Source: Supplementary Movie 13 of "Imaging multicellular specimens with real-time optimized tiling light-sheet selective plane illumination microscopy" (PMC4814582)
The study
The authors build a light-sheet microscope that tiles a small, thin light sheet across the field of view, and use it for 3D live imaging of C. elegans and zebrafish embryos. One application is left-right symmetry breaking in C. elegans embryos at the four- to six-cell stage.

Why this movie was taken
It shows two cells, ABa and ABp, of a live C. elegans embryo (strain LP162) whose endogenous non-muscle myosin II (NMY-2) is tagged with GFP. Signal is myosin II only; there is no separate membrane or nuclear marker. The four panels are 3D volume renderings in different orientations. Left and right panels use different colormaps, for display only, so colours should not be compared between them. The exact view of each panel is not stated; the related figure uses orthogonal views of both cells and views from the top of ABa. The embryo was imaged every 8.5 s, covering prophase to cytokinesis in the related figure. No clock or scale bar is printed, and some video frames are repeats.

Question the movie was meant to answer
How is myosin II distributed in ABa and ABp as they divide, and how, if at all, does it move?

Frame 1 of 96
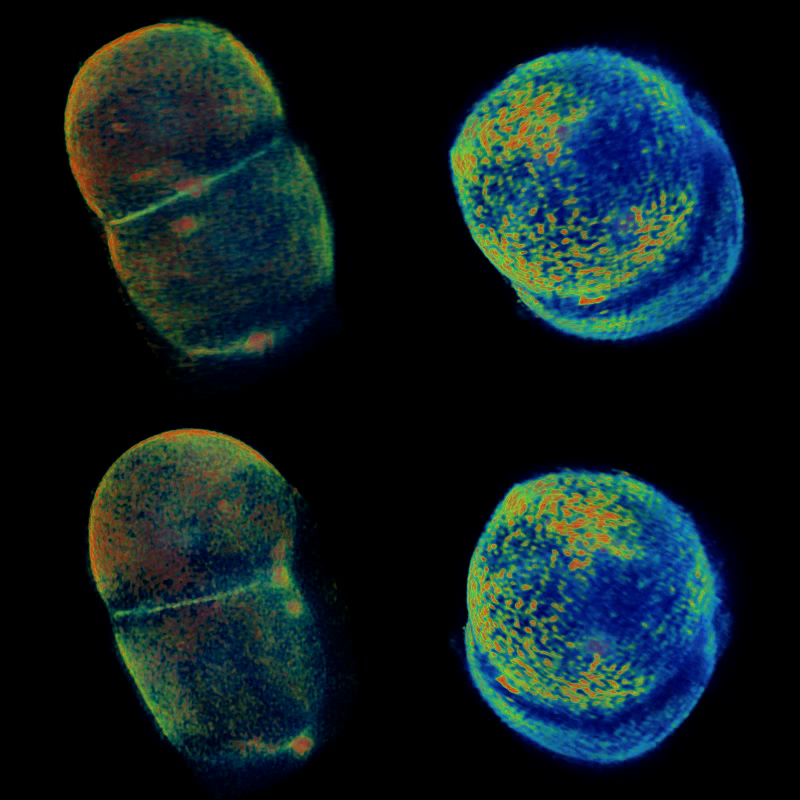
ABa and ABp are sister cells of the four-cell *C. elegans* embryo, about to divide and become four. Beneath each membrane lies an actin cortex on which non-muscle myosin II (NMY-2) assembles into filaments that pull on actin. That tension shapes the cell, drives flow where it is uneven, and later constricts the cytokinetic ring. In other studies, these two cells generate chiral, counter-rotating cortical flows as they divide, which help skew their spindles and set the embryo's left-right axis. The movie tests how NMY-2 is distributed through division and whether it moves in this way.

For now the cortex is active but has not organised for cleavage. NMY-2 forms many small, separate foci on the outer surface, dense in some patches and sparse in a broad region between them, with no equatorial band or furrow. This fits a cell before cytokinesis, probably prophase, though no DNA marker confirms it. The domed cell, probably ABa, carries more myosin along its free surface than its neighbour does. A thin NMY-2 line marks the contact between the sisters, with another at the second cell's far end, probably against P2. Compact bright bodies near these contacts may be midbody remnants or local myosin accumulations. One frame cannot show flow.

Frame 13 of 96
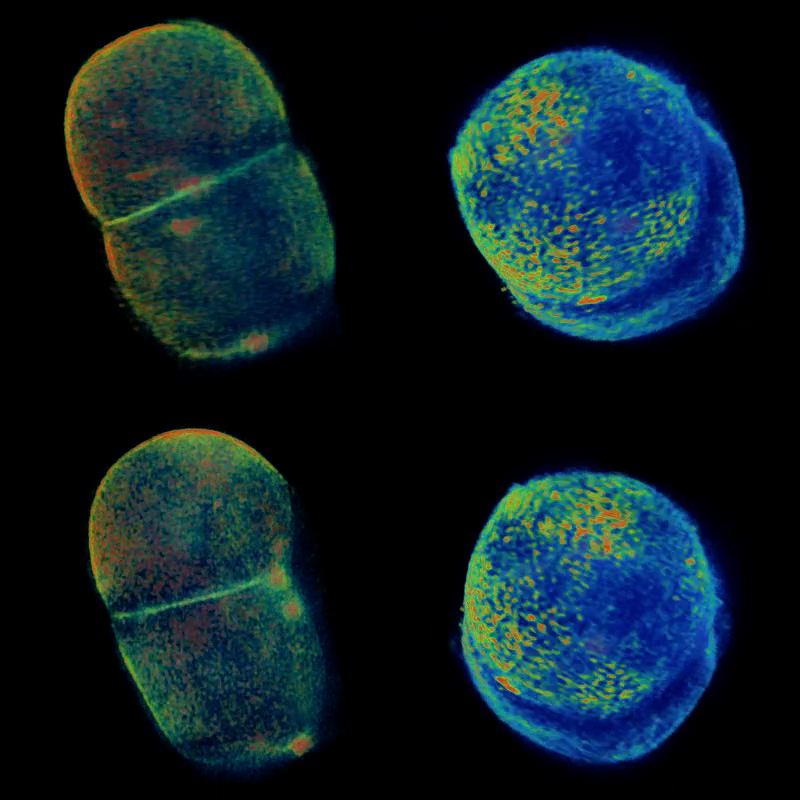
The cortex of the domed cell (probably ABa) is loosening its coarse myosin network. NMY-2 foci that began large and partly joined become smaller, dimmer and more separate, gradually rather than in one step. The dense patches thin out in place, and the myosin-poor region between them persists, so I see no coherent flow or rotation yet. Filament disassembly probably outpaces assembly as RhoA-driven activation falls. In the one-cell zygote, large foci likewise give way to a finer cortex before mitosis, and myosin returns at anaphase for cleavage. Bleaching could contribute, but the contact line between the sisters does not fade with the foci and looks slightly stronger in one view, which argues against uniform loss of signal.

Both cells keep their outlines, with no furrow. The compact bodies near the contacts stay put while cortical foci change, making midbody remnants more likely than transient myosin clusters.

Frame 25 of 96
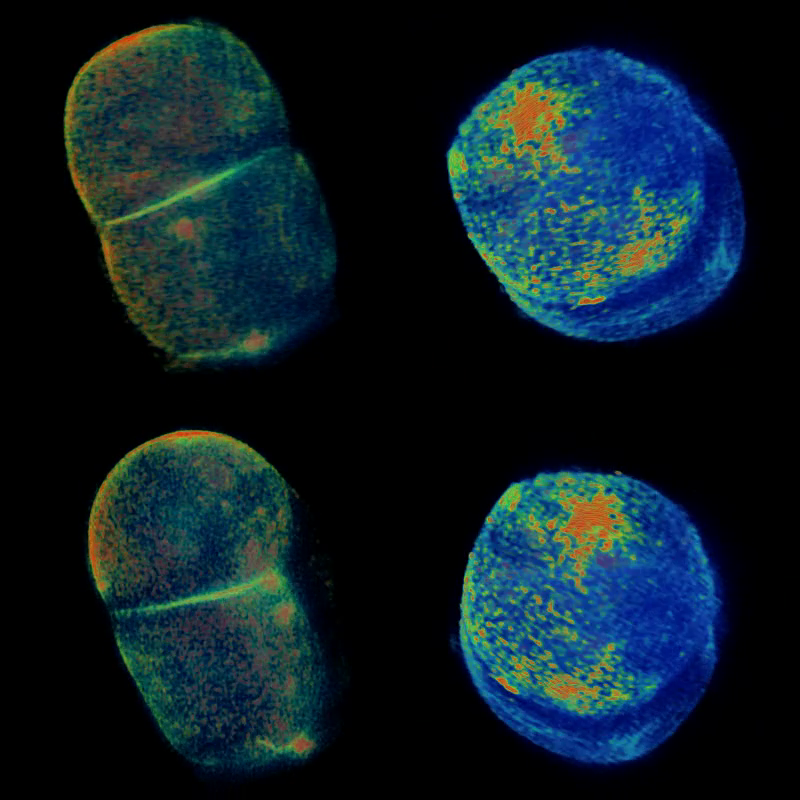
The domed cell (probably ABa) has stopped losing cortical myosin and is now concentrating it locally. Its NMY-2 foci first stay small and scattered, then crowd and merge into a compact patch on one side of the dome. A smaller patch follows on the opposite side. Most of this happens in the second half of the interval, so it is faster than the earlier thinning, and the regained signal makes bleaching a poor explanation for that loss.

Renewed RhoA activation probably drives NMY-2 assembly there, and contractility may pull nearby foci inward. The main patch condenses roughly where myosin was already dense, so I see local gathering but no clear rotation. With no spindle marker, the patches could be two parts of a forming equatorial band or two polar accumulations. Short arms of foci reach between them, but no continuous band or furrow exists.

NMY-2 also strengthens along the sister contact, so recruitment is not limited to the free surface.

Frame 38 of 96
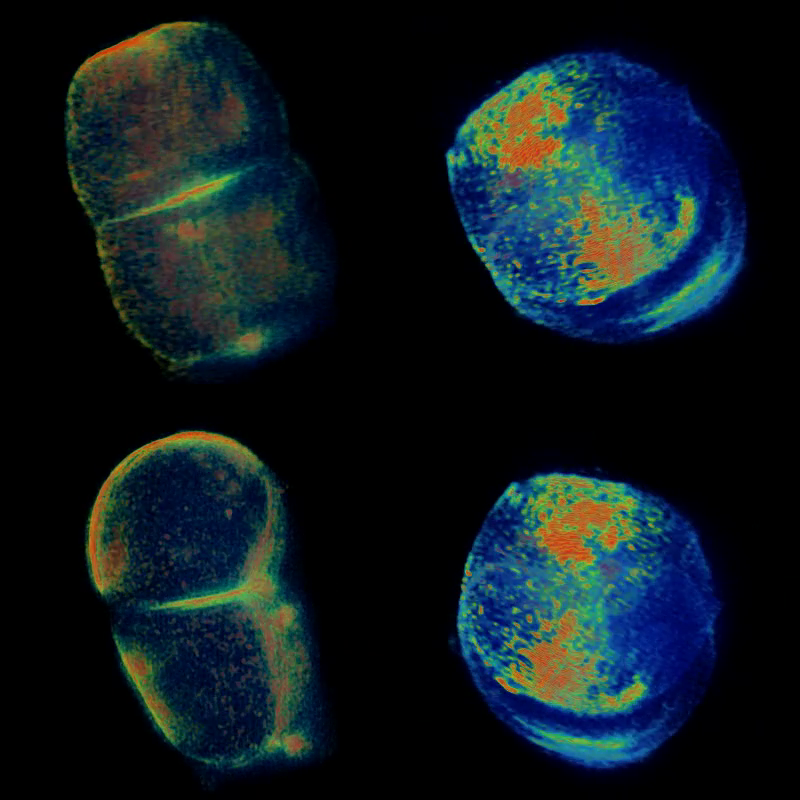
Both sisters are now assembling myosin for cleavage. In the domed cell (probably ABa), the two NMY-2 patches enlarge and extend toward each other, and a fainter bridge of myosin fills the gap. This favours two parts of one forming equatorial band over the polar accumulations I left open earlier. The change is slight at first, then quickens. Foci on one flank thin out as the patches grow, and some line up in oblique rows beside the nearer patch, suggesting that cortical flow is gathering myosin there. Local assembly under RhoA, probably triggered by the anaphase spindle, could contribute; these views cannot separate the two.

The second cell (probably ABp) follows, gaining a curved NMY-2 band and stronger cortex on opposite sides, while the sister contact also strengthens. The domed cell's cortex is also moving along the future band, not only toward it: foci on one flank slide one way at roughly 2 µm/min, and late in the interval those on the opposite flank creep the other way at about half that speed. This may be the start of counter-rotating flow, but it is still weak. Neither cell has a clear furrow: myosin is concentrating before visible ingression.

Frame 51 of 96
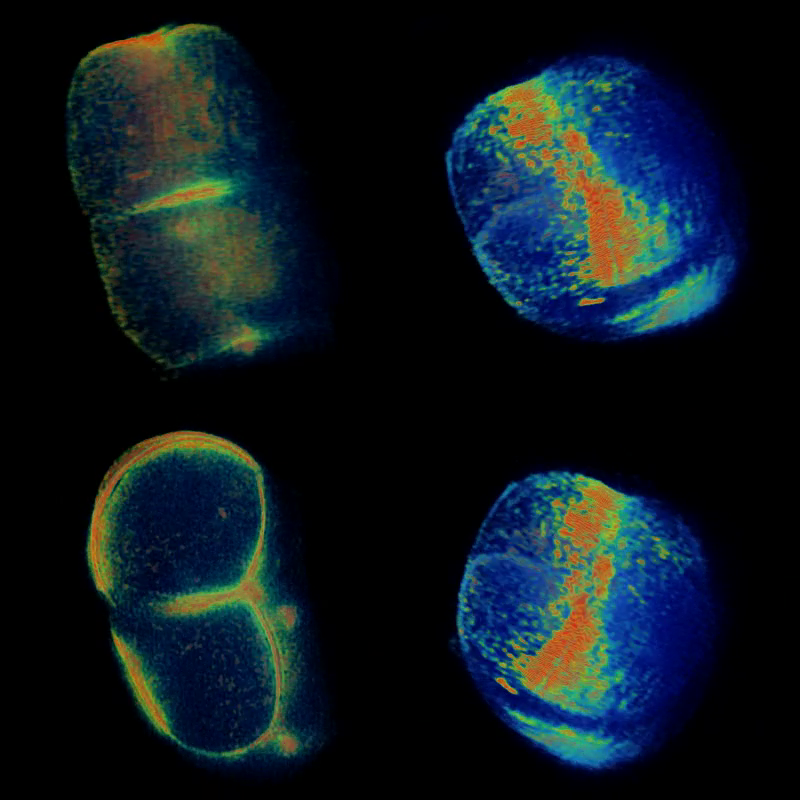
The domed cell (probably ABa) has joined its two myosin patches into one equatorial band, the precursor of the contractile ring, while its cortex streams in opposite directions on either side. Foci on one flank run along the band at roughly 2–3 µm/min, and those on the other run the opposite way at up to about 4 µm/min, generally faster than they approach it. The band and the sister contact turn only slightly meanwhile (the contact by about 7°), too little to carry the flanks that fast, so this is counter-rotating cortical flow rather than the cell turning as a block. Similar chiral flow is known in dividing ABa [PMC4269833; PMC7394549], though its handedness cannot be assigned here without knowing the view.

The patches narrow while extending toward each other, then bridge the gap late in the interval. Flanking cortex loses foci, and the outlying crescent dwindles as the band compacts. Flow toward the equator probably contributes, but zygotes with strongly reduced flow still assemble rings [PMC7546906], so local RhoA-driven assembly could supply much of the myosin.

The second cell (probably ABp) broadens its own band; opposed flow is not clear there. Viewed apparently along the division axis, NMY-2 sharpens around much of both cells, and along the sister contact it shortens and thickens, suggesting that both rings are concentrating there. Nested lines at the domed cell's edge may mark first ingression, but no deep furrow is visible.

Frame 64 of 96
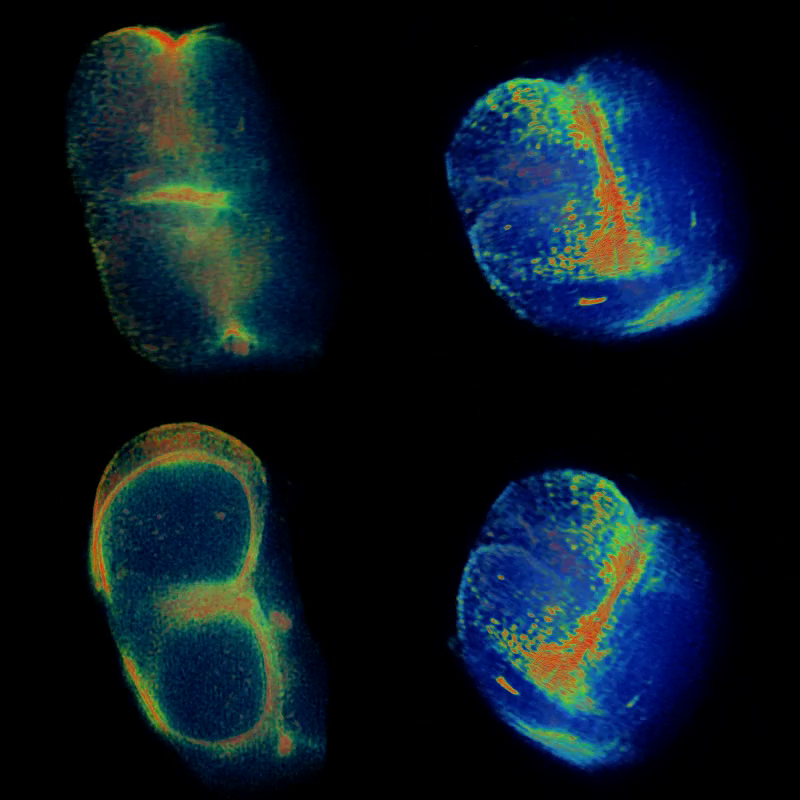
Both cells have moved from assembling their rings to constricting them. The domed cell (probably ABa) compresses its NMY-2 band into a narrow line, and its free surface folds into a notch that deepens mainly late in the interval. Viewed roughly along the division axis, its ring separates from the outer cortex most on the free side, confirming that the nested lines were early ingression. This closure is lopsided, as in the zygote, where one side of the ring often leads.

The second cell (probably ABp) indents near its far end, while its ring barely leaves the free flank. NMY-2 along the sister contact broadens and becomes diffuse, probably because the two rings are drawing apart there.

The division planes now begin to turn. One end of the domed cell's band swings sideways while the other stays nearly fixed, turning the band by about 13° and leaving scattered foci on one flank. The sister contact swings by about 17°, to roughly 25° from its starting angle. The domed cell's flanks still stream in opposite directions, but the turning is now fast enough to account for much of that motion. Since the opposed flow appeared before most of the swing, it could be driving the skew, as found in other work [PMC4269833]; spindle elongation and band straightening could also contribute.

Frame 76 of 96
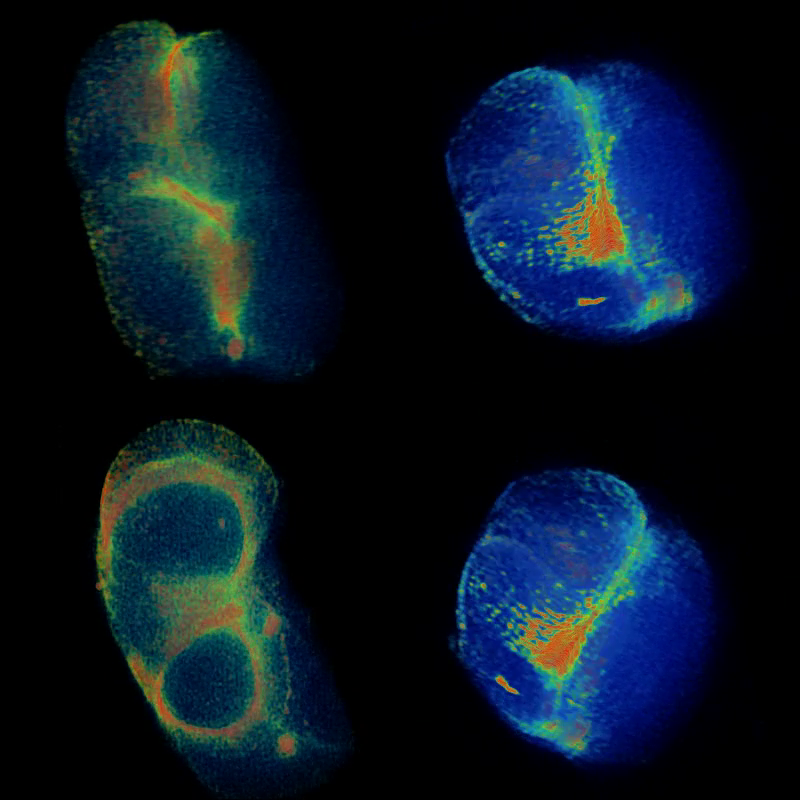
Both cells are well into cytokinesis, and their rings close off-centre. The second cell (probably ABp) pulls ahead: its ring opening loses about 40% of its area, against 30% in the domed cell, although both lose similar absolute area because its ring is smaller. Its NMY-2 ring rounds up as it leaves the sister contact and the flank beside the compact bodies while staying close to the opposite free flank. The domed cell's ring (probably ABa) narrows to an oval farther below its free surface. The paler, myosin-poor wedge between the rings widens, supporting the idea that they are drawing apart.

On the domed cell's surface, NMY-2 fades from the band's free end as the furrow deepens, through inward folding, disassembly or both. The remaining myosin gathers into a fan, with foci in rows converging on it, suggesting that flow or tension still draws cortex toward the furrow. Its flanks keep sliding in opposite directions until about frame 72, after which the opposed motion fades.

The sister contact turns by roughly another 18°, so the daughters are probably shifting past each other. Opposed cortical flow accompanying this turn strengthens the case that chiral flow helps drive the left-right skew, but nothing here tests the cause.

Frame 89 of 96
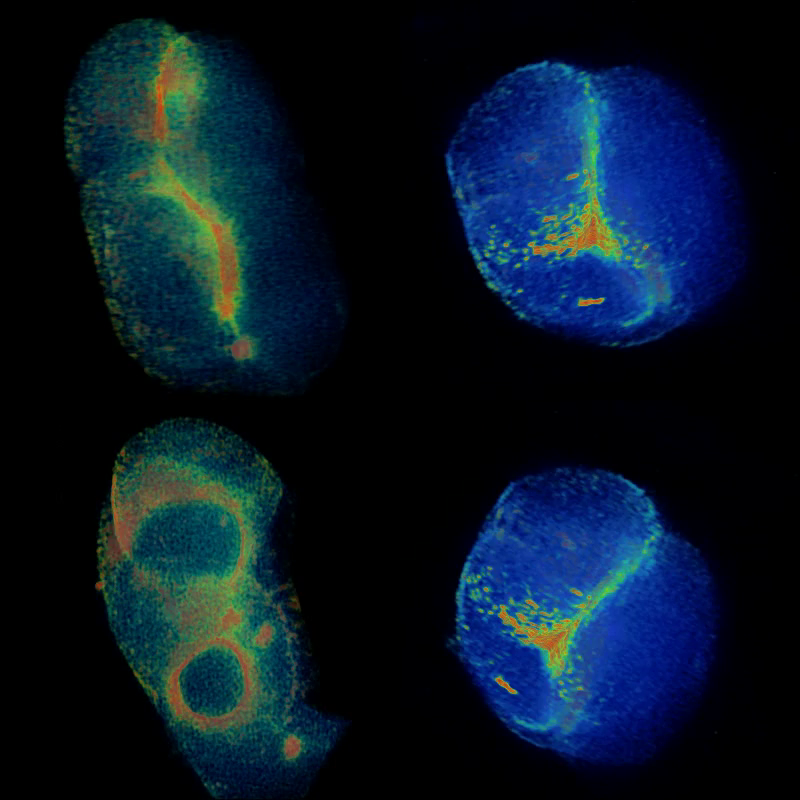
Both cells keep constricting, and neither ring has closed. The second cell (probably ABp) draws its NMY-2 ring off the free flank it had hugged, so that side was lagging rather than fixed. The ring stays round and strongly labelled as it shrinks, probably because myosin turnover or loss keeps pace with shortening. The domed cell's ring (probably ABa) flattens and narrows, trailing a broad myosin sheet that probably lines its furrow walls. Between the rings, the band of contact myosin shortens to a compact accumulation as the second ring pulls away.

On the surface, the domed cell loses most of its dense fan: foci separate, and the remainder forms a small three-armed junction where the furrow meets the neighbour's boundary. Furrow ingression and local disassembly could both contribute. Elongated foci still point toward the junction, consistent with tension.

The sister contact steepens by roughly another 20° and lines up with the second cell's furrow, extending the skew. Opposed streaming of the domed cell's flanks is no longer evident, so the late turn probably owes more to furrowing and the daughters settling against each other than to continuing flow.

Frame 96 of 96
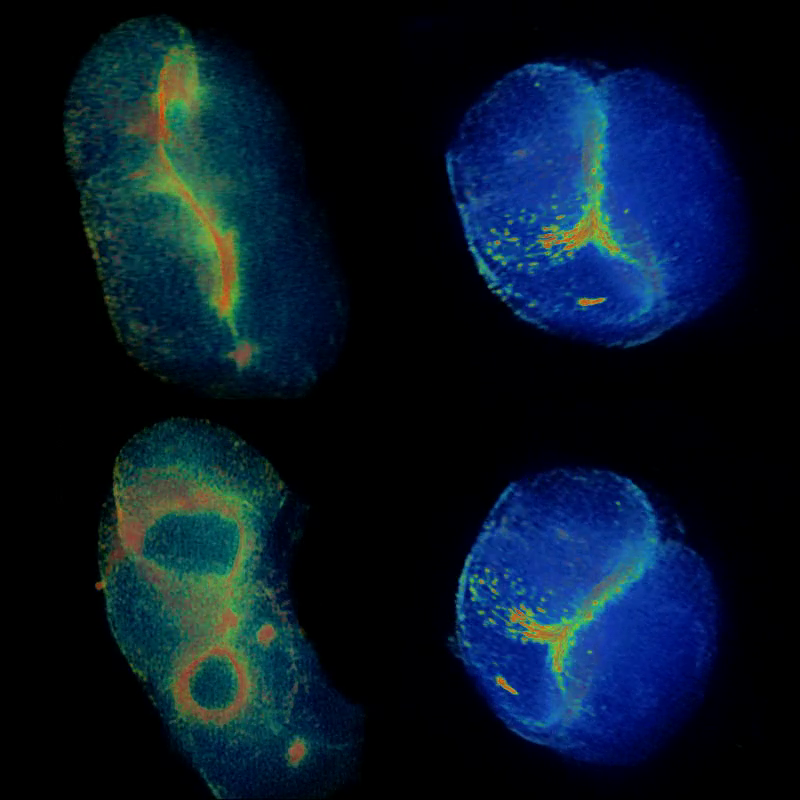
Both cells are still constricting when the movie ends, so neither closure nor abscission is seen. The second cell's ring (probably ABp) shrinks quickly and stays nearly round, its opening losing nearly half its area in about 17 s. The domed cell's ring (probably ABa) loses about a quarter and flattens further, with its myosin sheet still beside it. The compact contact accumulation persists between them.

On the domed cell's surface, NMY-2 leaves the dense core of the junction, and three slimmer arms emerge as the furrow draws in. Streaked foci on one flank still point toward it, which suggests that the cortex remains under tension. Furrow, sister contact and the second cell's furrow now form one nearly continuous bent myosin line, as expected if the daughters are settling into a skewed arrangement.

Overall, myosin goes from scattered foci to equatorial bands to off-centre rings. In the domed cell it converges on the equator while the two flanks stream in opposite directions along the band. That counter-rotating flow precedes most of the tilt and fades before the end, so it could drive the left-right skew, but the movie does not test this.

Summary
Non-muscle myosin II pulls on cortical actin, and these two sister cells redeploy it from a general tension network into rings that split them. The 96 frames hold 31 distinct volumes; at 8.5 s each they span about 4.3 min. At frame 1, the domed cell (probably ABa) carries scattered NMY-2 foci, which shrink and thin by about frame 13. By frame 25 they gather in two patches. These extend toward each other by frame 38 and join into an equatorial band by frame 51, as flanking cortex loses myosin. RhoA-driven assembly and cortical flow probably both contribute. The second cell (probably ABp) follows with its own band. From about frame 41 to the early 70s, the domed cell's flanks stream in opposite directions along the band. Furrows ingress from about frame 64, and both rings have separated from much of the outer cortex by frame 76. The sister contact starts to turn around frames 41–51, has turned roughly 60° by about frame 90, and joins the furrows in one bent line by frame 96. Neither ring closes on screen.

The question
Myosin is spread unevenly as cortical foci at first (frames 1–13), gathers into patches and then equatorial bands (25–51), and ends in off-centre constricting rings, with more at the sister contact and one fan of foci beside the domed cell's furrow (64–96). The movie answers the distribution part clearly. It also answers the movement part for the domed cell: myosin converges on the equator, and foci on its two flanks run along the band in opposite directions at roughly 2–4 µm/min (frames 41–60), weakly from frames 31–38 and fading by the mid 70s. At first this is faster than the turning of band and contact can explain, so it is counter-rotating flow, at speeds similar to those published for ABa [PMC4269833; PMC7394549]. The second cell's flow is not clear in these views. Handedness cannot be assigned because the viewing side is not stated, and whether the flow causes the tilt is not tested.

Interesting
The opposed flow appears before most of the tilt: by frame 51 it is near full speed, while the contact has turned less than 10°. This order fits flow driving the skew, as weak changes to Rho signalling alter both in other work [PMC4269833]. I am fairly confident of the order, less of the cause. Tracking spindle poles with NMY-2 in embryos with altered flow would test it.

The rings close from different sides. The domed cell's ring leaves its free surface first, while the second cell's ring first leaves the flank beside the compact bodies and hugs its free flank until after frame 76. In the two-cell embryo, off-centre closure of AB needs its neighbour's contact [PMC10709429], so different contacts may set the lagging side here. I am moderately confident, since ring tilt distorts the view. The second ring ends smaller mainly because it starts smaller: both openings lose similar area per volume. Measuring rings in 3D, with neighbours removed, would help.

Foci persist on only one flank of the domed cell's furrow (frames 76–96), and the other flank is poor in myosin from frame 1. This could reflect contact-dependent inhibition of myosin or an early left-right difference. I am confident of the pattern but not its cause, because signal loss with depth could contribute. Imaging from opposite sides with a membrane marker would help.

